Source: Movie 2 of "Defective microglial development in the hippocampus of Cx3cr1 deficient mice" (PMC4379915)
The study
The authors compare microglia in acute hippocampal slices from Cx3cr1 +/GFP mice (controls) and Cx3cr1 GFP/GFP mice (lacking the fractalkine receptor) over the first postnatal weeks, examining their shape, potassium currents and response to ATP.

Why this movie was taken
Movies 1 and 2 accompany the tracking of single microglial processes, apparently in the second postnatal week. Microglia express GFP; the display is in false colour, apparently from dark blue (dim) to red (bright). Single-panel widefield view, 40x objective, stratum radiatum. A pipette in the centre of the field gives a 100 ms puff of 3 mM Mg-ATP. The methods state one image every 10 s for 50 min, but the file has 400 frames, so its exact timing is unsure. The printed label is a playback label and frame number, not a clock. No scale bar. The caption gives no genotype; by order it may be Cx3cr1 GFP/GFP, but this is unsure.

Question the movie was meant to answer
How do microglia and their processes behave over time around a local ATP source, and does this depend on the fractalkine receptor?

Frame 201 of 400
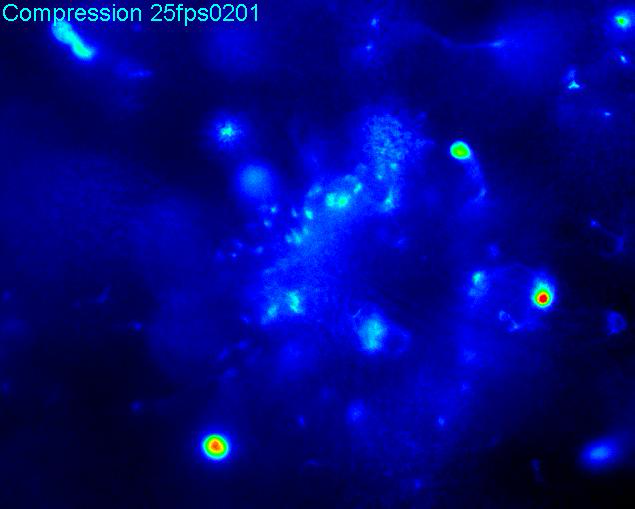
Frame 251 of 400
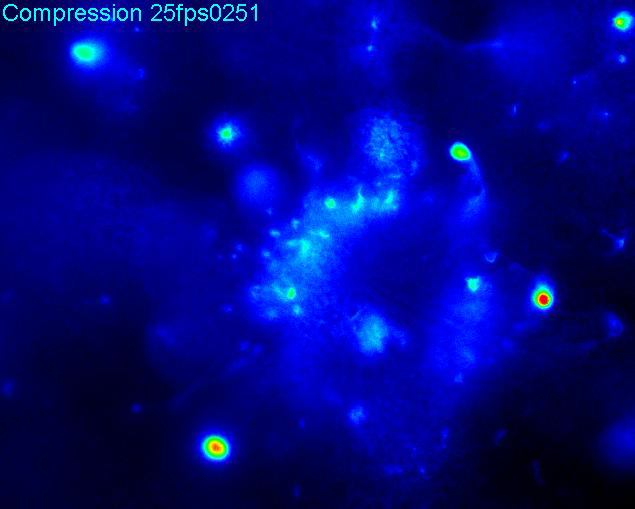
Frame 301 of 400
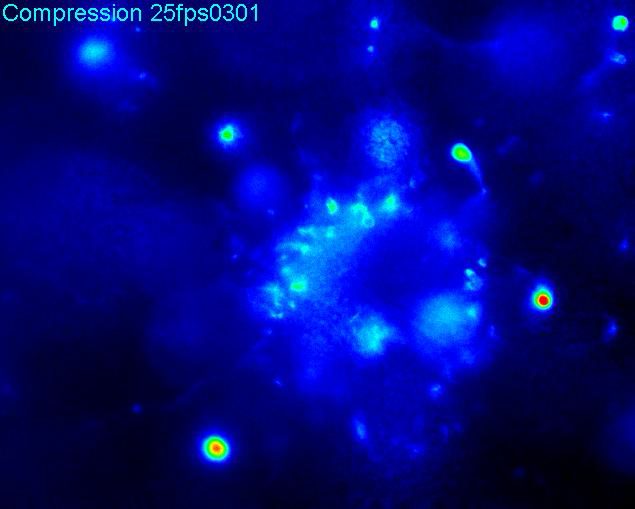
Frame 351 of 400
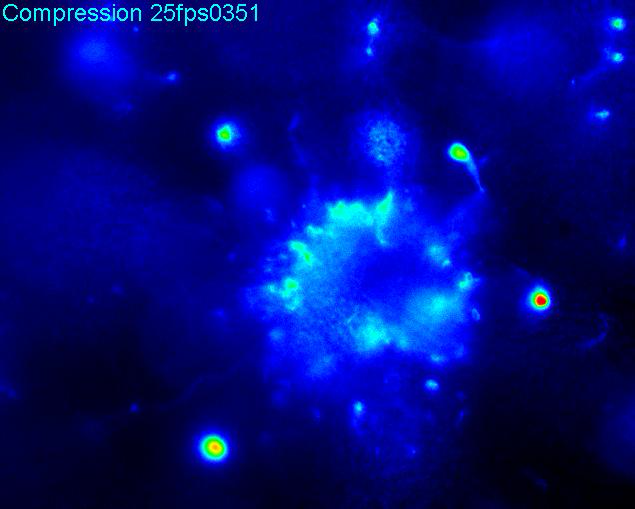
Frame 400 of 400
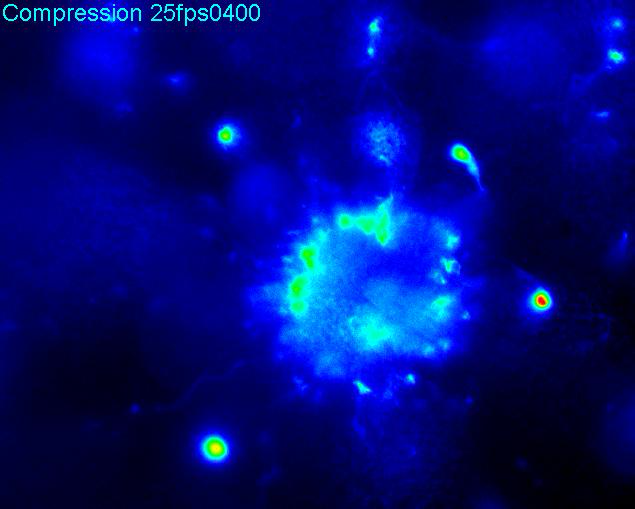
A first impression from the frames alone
The ring may be the in-focus rim of a bowl of processes converging at another depth, rather than a truly hollow ring. Seen: sharp beads and clumps sit toward the outer side of the crescent and hardly advance, while smooth GFP haze extends inward from them, strengthens steadily and finally reaches into the core without sharp endings. Processes stopping in the focal plane should leave their sharp tips at the inner edge. Inference: the processes may tilt out of the plane as they approach, so their tips meet above or below it. The core could then be filling out of focus, and a comparison of ring closure with movie 1 would partly compare focal planes.

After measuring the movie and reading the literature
Blurred fluorescence fills the ring, apparently off-focus
In the one available movie of a mouse brain slice lacking the fractalkine receptor, immune-cell processes seem to stop in a ring around an ATP pipette, but a growing blurred glow fills the ring and probably comes from cell material above or below the focal plane.

First, the limits. This is one field in one receptor-null movie. The deciding test, a z-stack with the source depth marked, cannot be run, and the focus-stability check was not clean: of 9 bright objects away from the ring, 3 kept their contrast between about frames 197 and 392, 4 lost it and 2 gained.

When ATP is puffed into a slice, microglial processes converge on it. In the control movie they close into one sharp bright knot. In movie 2, which Fig 3A identifies as the null example, beads form a ring around a dark middle. Is the middle empty, or out of focus?

The first reader was largely right about what is seen. A smooth glow grows inside the beads: the mean index in the 10 um pipette circle rises from 62 to 172. At frame 395 it reaches at least 3 um further in than the sharp detail in 11 of 12 sectors, though the sectors share the core. It brings little fine detail. Real focused textures added to the early core at similar brightness would raise the detail score to 10-12; the observed 1.98 matches about a tenth focused material, also after simulated compression. One defocused disc appears inside sharp right-hand tips and spreads inward.

The rim's halo is too weak, and the field mean is flat. Drift is less easily dismissed: two large somata keep their widths and total peripheral detail is flat, but other objects change in opposite directions. The control, with similar optics, fills sharply, its central detail rising from 3.8 to 28.5, yet it too shows brief haze before closure.

Two parts need correction. Sharp detail does advance, moving inward in 9 of 12 sectors and outward in 3. And a 'bowl' is untested inference: separate processes from cells at another depth would look alike, and above cannot be told from below. No receptor effect on depth can be claimed from one movie per genotype.

The passages read mention no depth control for the ATP assay. By eye its 35-minute panels match frame ~145 in both movies, before most of the filling. The published difference in circle fluorescence, which itself collects defocused light, is not overturned. Single-plane tracking of sharp tips could be biased in this field.

The nearest opened study used a 12 um projection centred on the tip and saw full but delayed convergence in another mutant (PMC6916289). That design is the needed test. The result is a useful caution, not a new mechanism.

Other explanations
1. Focus or tissue drift, ~12% as main cause. Against it: two large somata keep their widths (5.65 to 5.2; 4.2 to 4.1 px), total peripheral detail is flat (3.73-3.97), a static arc stays sharp (correlation 0.67). For it: 4 of 9 peripheral objects lost contrast, 2 gained, 3 held, some because cells moved away. Opposite changes argue against one uniform shift, not against tilt or local movement.
2. Dense fine branches in focus, ~8%. About 10% focused detail fits. A lower-left mesh is mostly static (correlation 0.50 against 0.20 for left-rim beads, f200 to f395), more like tissue texture. Branches finer than the optics resolve cannot be excluded.
3. Optical halo of the focused rim, ~5%. A skirt from an isolated soma predicts 2-21 units against 72-136 measured; the model is crude.
4. A delayed version of the control sequence, a contributor (~40%), not exclusive. Movie 1 also has haze before closure, but its core is sharper for less gain: S 5.6 (floor 3.8) at dI 41, against 1.9 (floor 1.1) at dI 102.
5. Display scaling, bleaching or splices: no duplicates or jumps, field mean 66-67.

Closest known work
Nearest, opened: PMC6916289. ADP pipette in hippocampal slices, two-photon, 12 um z-projection centred on the tip, shrinking 'clear area'; wild type and P2Y13 null both converge fully, the null later, with less ramified cells. Same: a purine pipette, clear area, delayed arrival in a less ramified mutant. Differs: depth is sampled, another receptor, no defocused core.
PMC4634193, opened: two-photon stacks, processes drawn to a 2Me-ADP pipette after seizures, agreeing with an earlier wide-field study. No ring or focus analysis.
PMC5237828, opened: CX3CR1 loss reduces seizure-type process convergence on neurons, while another convergence type is unaltered in the null. No ATP-pipette ring in the passages read.
PMC13476746, abstract only: CX3CR1-null microglia migrate more to laser lesions.
Left as new: only that this field's apparent ring fills with unfocused signal after the paper's endpoints. Six searches found no report of it.

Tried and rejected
Rim halo: 2-21 predicted, 72-136 measured. Duplicates or jumps: none. Focused fine texture as main source: about 10% fits. Compression hiding detail: a JPEG round trip changes injected S by under 5%. Uniform focus drift: not supported but not excluded, since only 3 of 9 peripheral objects were stable. My first report relied on two stable somata and was too firm. Correlations at f100 and in raw coordinates often hit the search limit and are not used.

